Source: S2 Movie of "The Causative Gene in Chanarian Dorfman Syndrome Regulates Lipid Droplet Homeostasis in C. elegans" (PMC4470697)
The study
The authors work on dauer larvae, a non-feeding, stress-resistant stage that lives on stored fat. They ask what CGI-58, a lipid droplet-associated protein whose human counterpart is mutated in Chanarin-Dorfman syndrome, does at lipid droplets, using mutants with or without it and with or without the energy-sensing kinase AMPK.

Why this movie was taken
It is one of four movies of droplets in living larvae, one per genotype (control daf-2, CGI-58 mutant, AMPK mutant, double mutant). This is the CGI-58 mutant, daf-2; cgi-58. Lipid droplets are labelled with the red fluorescent fatty acid C1-BODIPY-C12, fed from the L1 stage and shown here in grey. The larva was paralysed with levamisole on an agarose pad and filmed 32 h after the shift to 25°C that induces dauer formation, by spinning-disk confocal with a 63x objective, for 15 min. One panel; no clock or scale bar is visible in the frames supplied, and the frame interval is not stated.

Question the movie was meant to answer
How do lipid droplets behave over 15 min in a living larva lacking CGI-58: do their positions, sizes, shapes or relations to one another change or stay the same?

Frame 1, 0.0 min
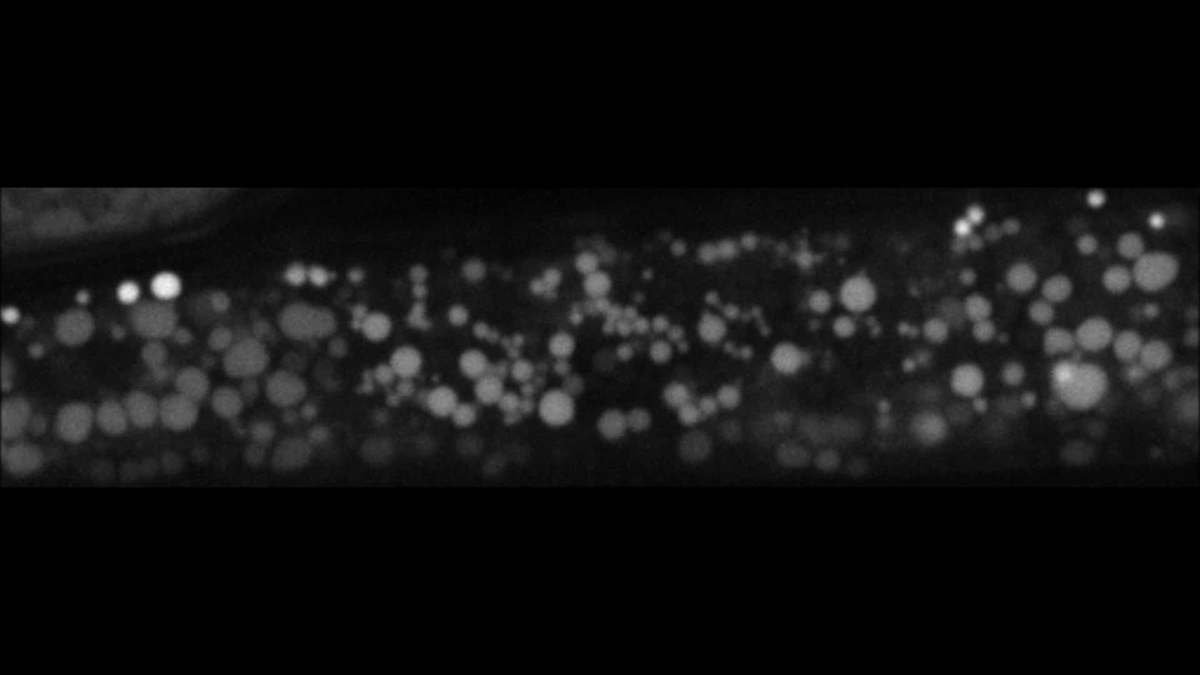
This larva is packing its tissues with stored fat as it enters dauer, a stage that does not feed and must live on these reserves. Most of the fat in *C. elegans* sits in intestinal and hypodermal cells, as lipid droplets: a triglyceride core under a phospholipid monolayer studded with proteins. In mammals, CGI-58 sits on this surface and co-activates the lipase ATGL. In *C. elegans* dauers, AMPK restrains ATGL-1 so that fat is rationed. The daf-2 background, with reduced insulin signalling, drives dauer entry at 25°C. With CGI-58 missing, the movie asks whether droplets hold their places and sizes, or whether they move, fuse, exchange lipid or shrink.

At the start the store is abundant and varied. Large droplets lie among clusters of much smaller ones, and most are round, as surface tension would make them. A few look elongated or lobed, but one optical section cannot tell touching or overlapping droplets from fusing ones. A few droplets along the tissue edge hold far more C1-BODIPY-C12 signal than their larger neighbours, so the fatty acid is unevenly distributed; they may belong to another cell type, probably hypodermis. In the close-up, large droplets ring a droplet-free space, possibly a nucleus.

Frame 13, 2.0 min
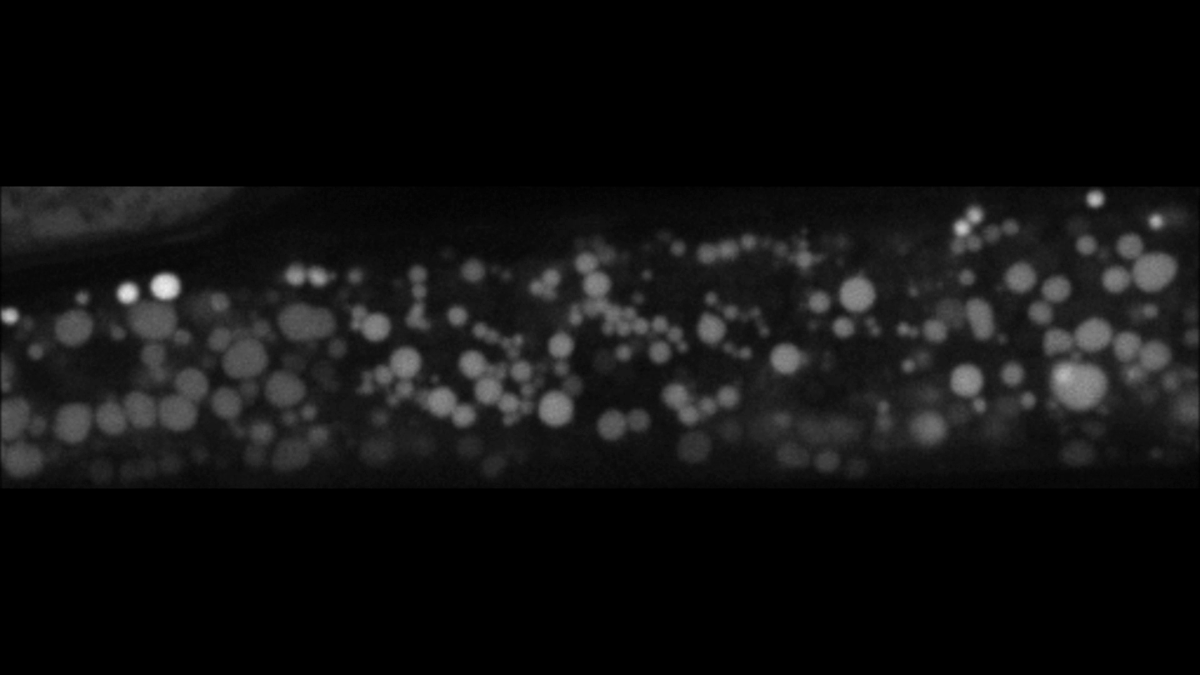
Two lipid droplets appear to have coalesced. The pair, one larger than the other, sat in contact at 0.0 and 1.0 min with a clear notch between them and a dip in C1-BODIPY-C12 signal at the join. By 2.0 min a single elongated, smooth-sided body with even signal occupies their place. It is about 13% shorter end to end than the pair, yet fills nearly the same area, as expected if the lipid was kept and the two cores joined. The section is renewed only once a minute, so the merger falls somewhere between 1.0 and 2.0 min and its speed is not resolved. The smaller partner did not shrink visibly beforehand, which argues against transfer spread over several minutes. One optical section cannot fully exclude one droplet sliding over the other, but the lost notch makes that less likely.

The product has not yet rounded up. Two droplets bring more surface than one sphere of the same volume needs, so surplus phospholipid may be lowering surface tension, or crowded cytoplasm may be slowing relaxation.

Nearly all other droplets, including many touching pairs, keep their positions and sizes, so contact alone is not enough for fusion. One event cannot show that losing CGI-58 caused it.

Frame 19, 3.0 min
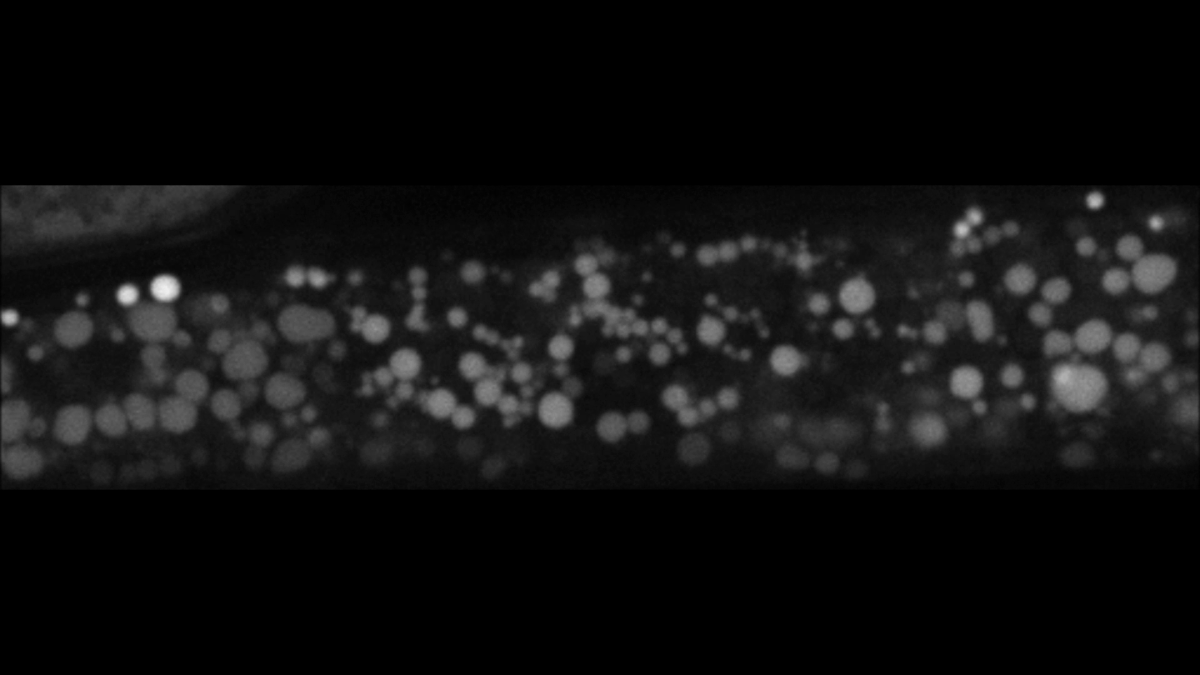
The lipid droplets hold steady over this minute. No further merging is visible, and the larva's slight overall shift carries neighbouring droplets together, so their relative positions and sizes do not measurably change. Any lipolysis is too slow to show on this timescale.

The apparent fusion product stays single and evenly labelled, with no boundary returning, though its length is still about 1.7 times its width. In cultured cells, coalescing droplets join their surfaces within 10 s and then take about 100 s to become one sphere (PMC3009727), so rounding is slow here. Low monolayer tension or confinement by surrounding structures could hold the shape. Two overlapping droplets are a weaker alternative, because they should show a brighter zone of overlap or a seam.

Lipid mixing offers a second test. Along the tissue edge, a strongly labelled droplet stays next to a large, weakly labelled one without their C1-BODIPY-C12 signals evening out, and a bright spot on another large droplet does not spread. Dye should disperse quickly through a shared liquid core, so these neighbours probably remain separate droplets, possibly in different cells.

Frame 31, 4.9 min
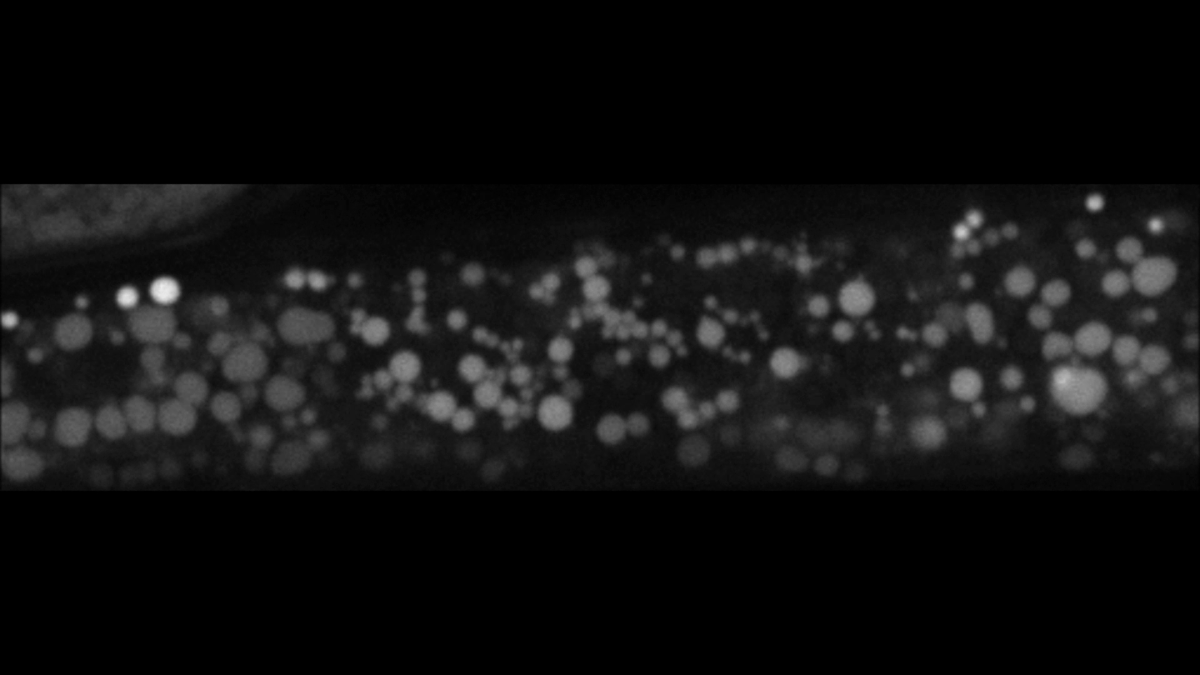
One faint, small droplet pressed against the large spotted droplet disappears between 3.9 and 4.9 min. It had kept its place and signal since the start, and the equally small droplets around it do not change, so a general shift of focus is unlikely. It may have merged into its large neighbour, whose volume would grow too little to measure, or slipped out of the optical section.

The other droplets stay put, with no other clear merging, splitting or change in size. Even the small ones in the clusters keep the same neighbours and spacing, apart from a slight shift of the whole larva. Levamisole paralyses muscle but should not stop motors inside cells, so this stillness suggests that the droplets are held by crowded cytoplasm or by contacts with ER or cytoskeleton, rather than being carried about.

Most touching droplets keep their boundaries, so their monolayers probably still resist coalescence without CGI-58. The possible fusion product is slightly less elongated than at 3.0 min and still has no internal boundary, as expected of one droplet relaxing slowly.

Slow fat loss could still be under way: a 3% fall in diameter, hard to see here, would already remove about 9% of a droplet's volume.

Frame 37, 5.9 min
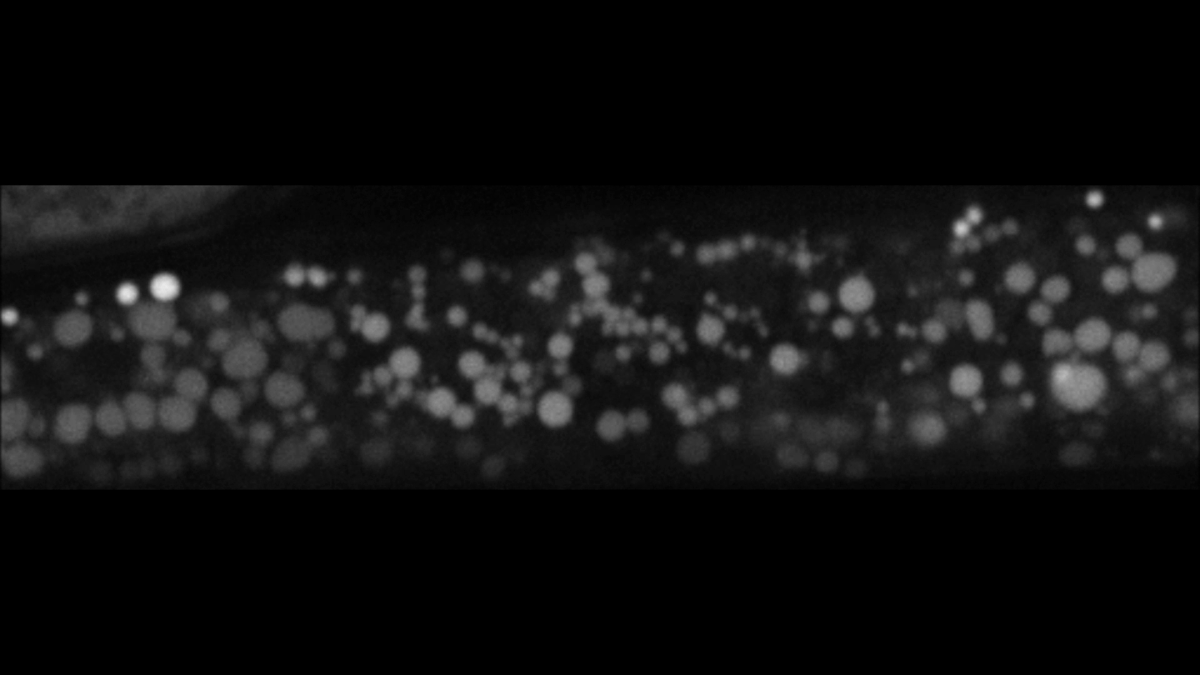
The droplets again hold their positions, sizes and neighbours. The only common movement is a slight shift of the whole larva, with no visible merging, splitting or shrinkage.

Lipid transfer between touching droplets is also not apparent. In mammalian fat cells, CIDE proteins at contact sites let triglyceride pass from a smaller droplet to a larger one over minutes to hours. Here the small droplets pressed against large ones do not visibly shrink, though one minute would miss slow transfer.

One droplet wedged among larger neighbours keeps an angular, flattened outline. Free oil would round up, so neighbours or structures outside the section may be deforming it, or a second droplet may overlap it. Confinement could likewise slow the possible fusion product, which stays elongated and evenly labelled. The bright spot on the large droplet keeps its place and its contrast, so its dye is not mixing into the core beside it.

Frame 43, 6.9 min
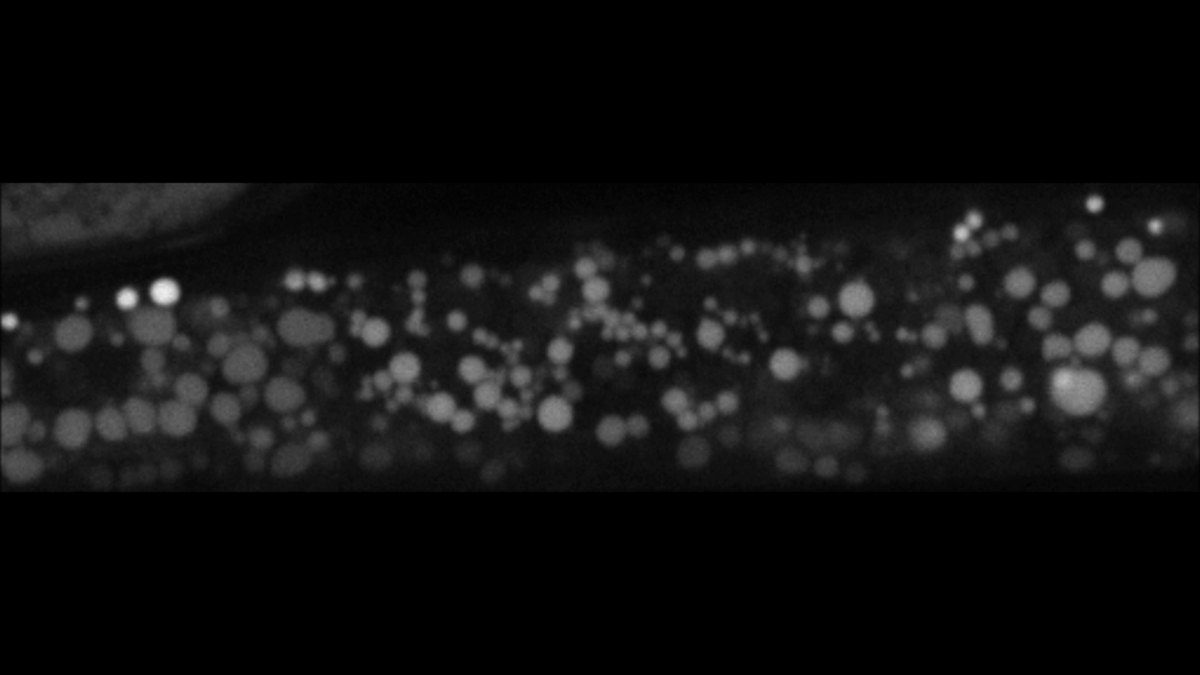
The store stays essentially static. Droplets keep their sizes and neighbours while the larva drifts slightly as a unit, with no clear merging or splitting. Around the droplet-free space, the ring of large droplets keeps its spacing, so whatever fills that space, perhaps a nucleus, probably excludes them and helps fix their positions.

The strongly labelled spot on the edge of the large droplet also stays as it was: at 6.9 min it is still about one and a half times as bright as the droplet that carries it. If a small, dye-rich droplet had fused there, its C1-BODIPY-C12 should have spread through the shared core. Its steady contrast fits a separate small droplet lying against or over the large one.

The strongly labelled droplets along the tissue edge remain distinct from their dim neighbours, so there is no sign of lipid mixing there.

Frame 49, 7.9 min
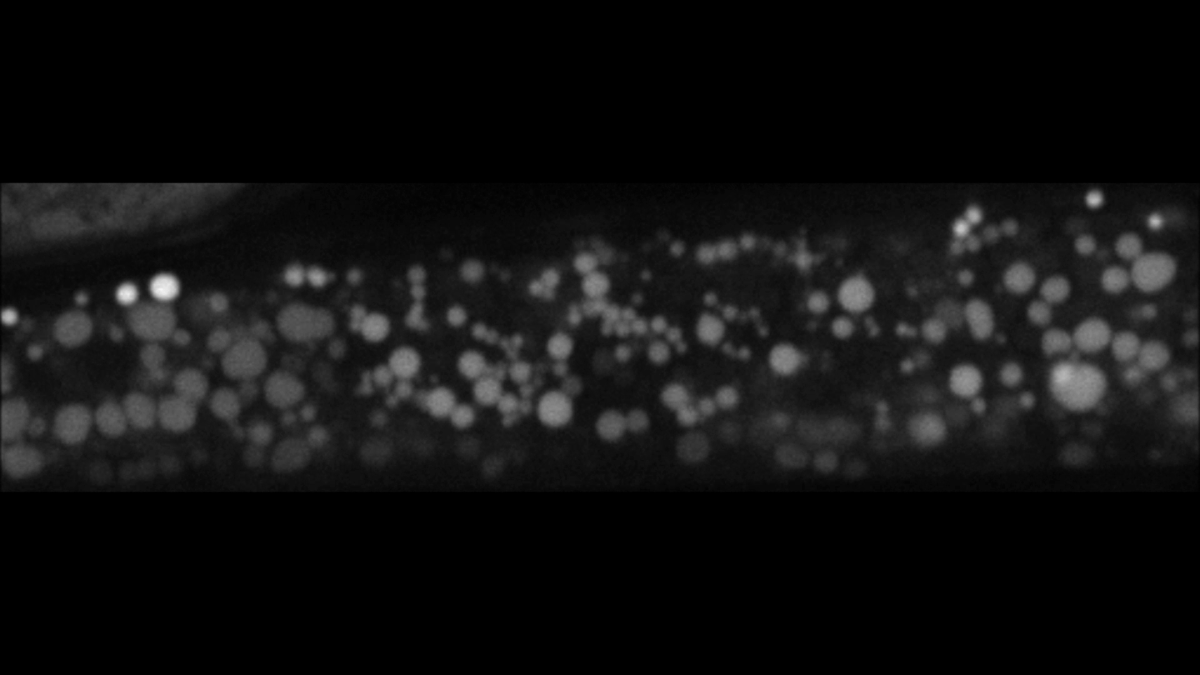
The droplet store stays unchanged for another minute. Its droplets keep their sizes, shapes and neighbours while the larva drifts slightly as a unit, with no visible merging or splitting.

The strongly labelled spot on the large droplet's edge is as distinct as before. C1-BODIPY-C12 released into a shared liquid core should disperse within seconds and not stay in one place for eight minutes. The spot is therefore probably a separate small droplet lying against or partly over the large one. The large droplet's outline also bulges there, as overlap would produce.

The angular droplet nearby has not rounded up, which fits lasting confinement or overlap. The possible fusion product is still about 1.6 times as long as wide and remains a single, evenly labelled body. Monolayers lacking CGI-58 can therefore mostly stay apart for minutes at close range, although slow lipolysis or lipid transfer remains untested.

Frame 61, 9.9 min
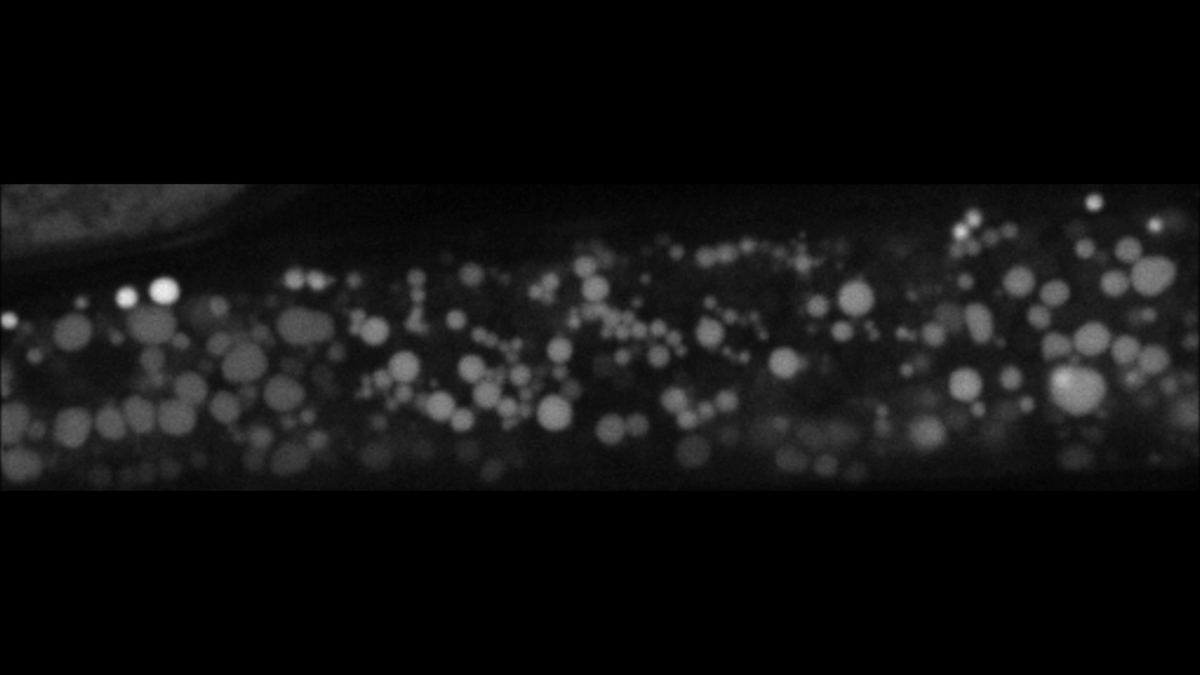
The fat store remains static for two more minutes. Droplets keep their sizes, shapes and neighbours while the larva drifts slightly as a unit, with no visible merging, splitting or loss. The strongly labelled spot stays on the edge of its large droplet, supporting the reading of two separate droplets.

The small droplets are the most sensitive test of lipolysis. Lipases work at the surface, and small droplets have the most surface for their volume, so they should shrink or vanish first. Chains and clusters of them persist, even the tiny ones near the resolution limit, so rapid breakdown is unlikely here. AMPK is intact in this mutant and probably still restrains ATGL-1, though slow turnover over hours would not show. Nor do small droplets visibly feed larger ones: triglyceride barely dissolves in water, so such ripening would need contact sites or transfer proteins.

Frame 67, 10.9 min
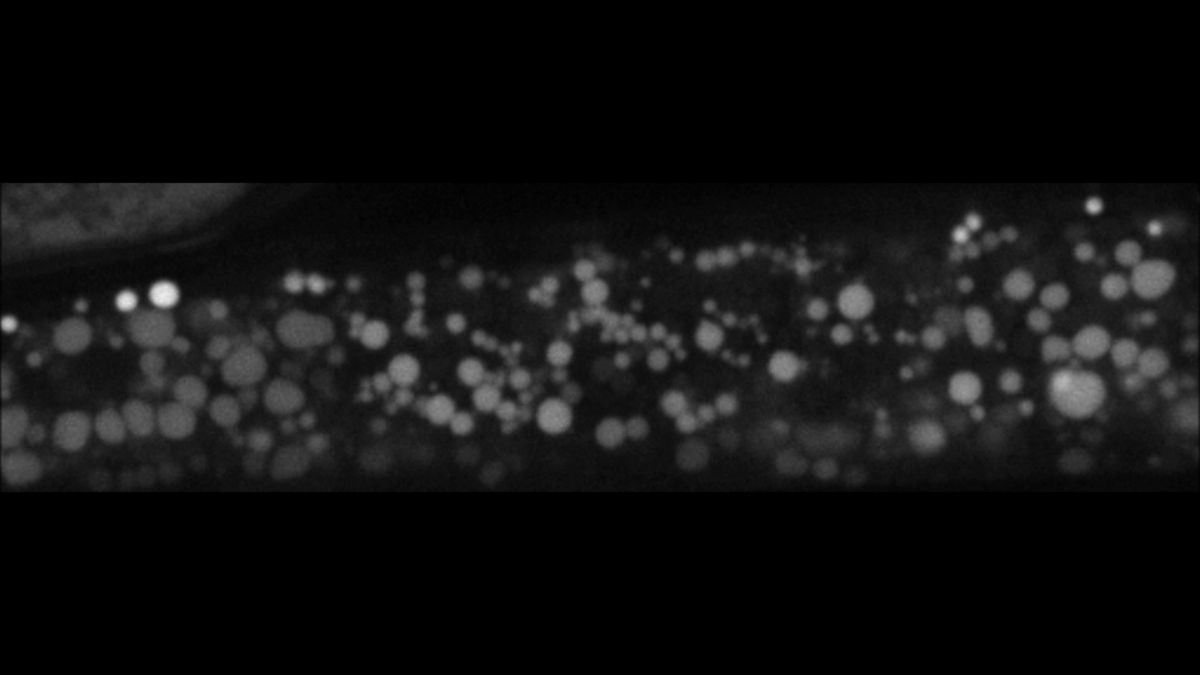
The fat store holds still for another minute. Droplets around the droplet-free space keep their sizes, gaps and neighbours as the larva drifts slightly as a unit, and nothing visibly merges, splits or shrinks. The closely packed row along one side of that space also keeps its separate outlines, so these monolayers still resist coalescence without CGI-58.

The uneven labelling also persists: the strongly labelled droplets at the tissue edge stay far brighter than the large, weakly labelled droplet beside them. A free fatty acid could leave one droplet and enter another, so this lasting contrast suggests that much of the C1-BODIPY-C12 is esterified into stored lipid or kept apart by a cell boundary. Differences in lipid composition could also maintain it. Stable contrast therefore argues against rapid exchange between these neighbours, but does not measure lipolysis, which could still be proceeding slowly.

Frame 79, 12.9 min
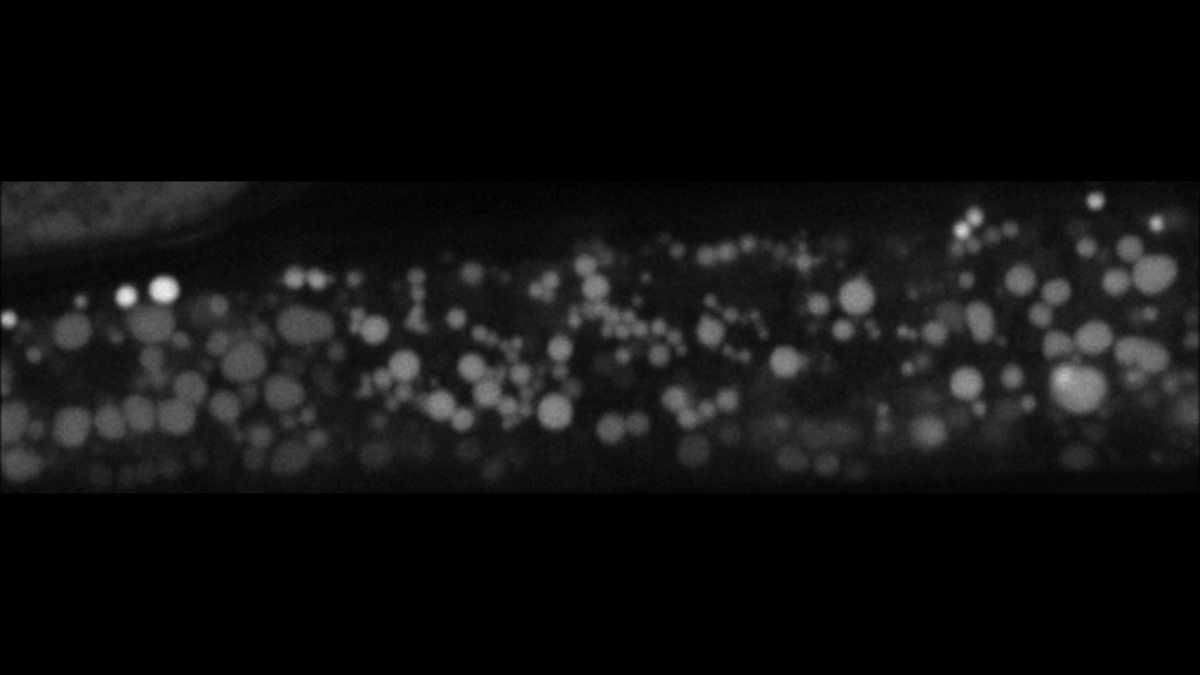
Two lipid droplets of similar size, lying near the large droplet with the bright spot, appear to have fused. They keep a clear boundary and steady sizes through 10.9 min. By 11.9 min one elongated body with even C1-BODIPY-C12 signal replaces them, about 12% shorter end to end than the pair but of the same area, and it persists at 12.9 min. With no shrinkage of either partner beforehand, this favours coalescence of the two cores over gradual lipid transfer, although movement out of the optical section could mimic part of it.

This second event strengthens the fusion reading from 2.0 min, whose product has stayed single while slowly becoming less elongated. The new product also stays elongated for at least a minute and keeps a dent where a small droplet lies against it. Two equal spheres carry about 26% more surface than one of their combined volume, so excess monolayer lipid, or confinement by such neighbours, probably slows rounding.

Other droplets, including touching pairs, stay unchanged. Fusion is therefore rare but recurrent here; whether losing CGI-58 promotes it needs the control movie.

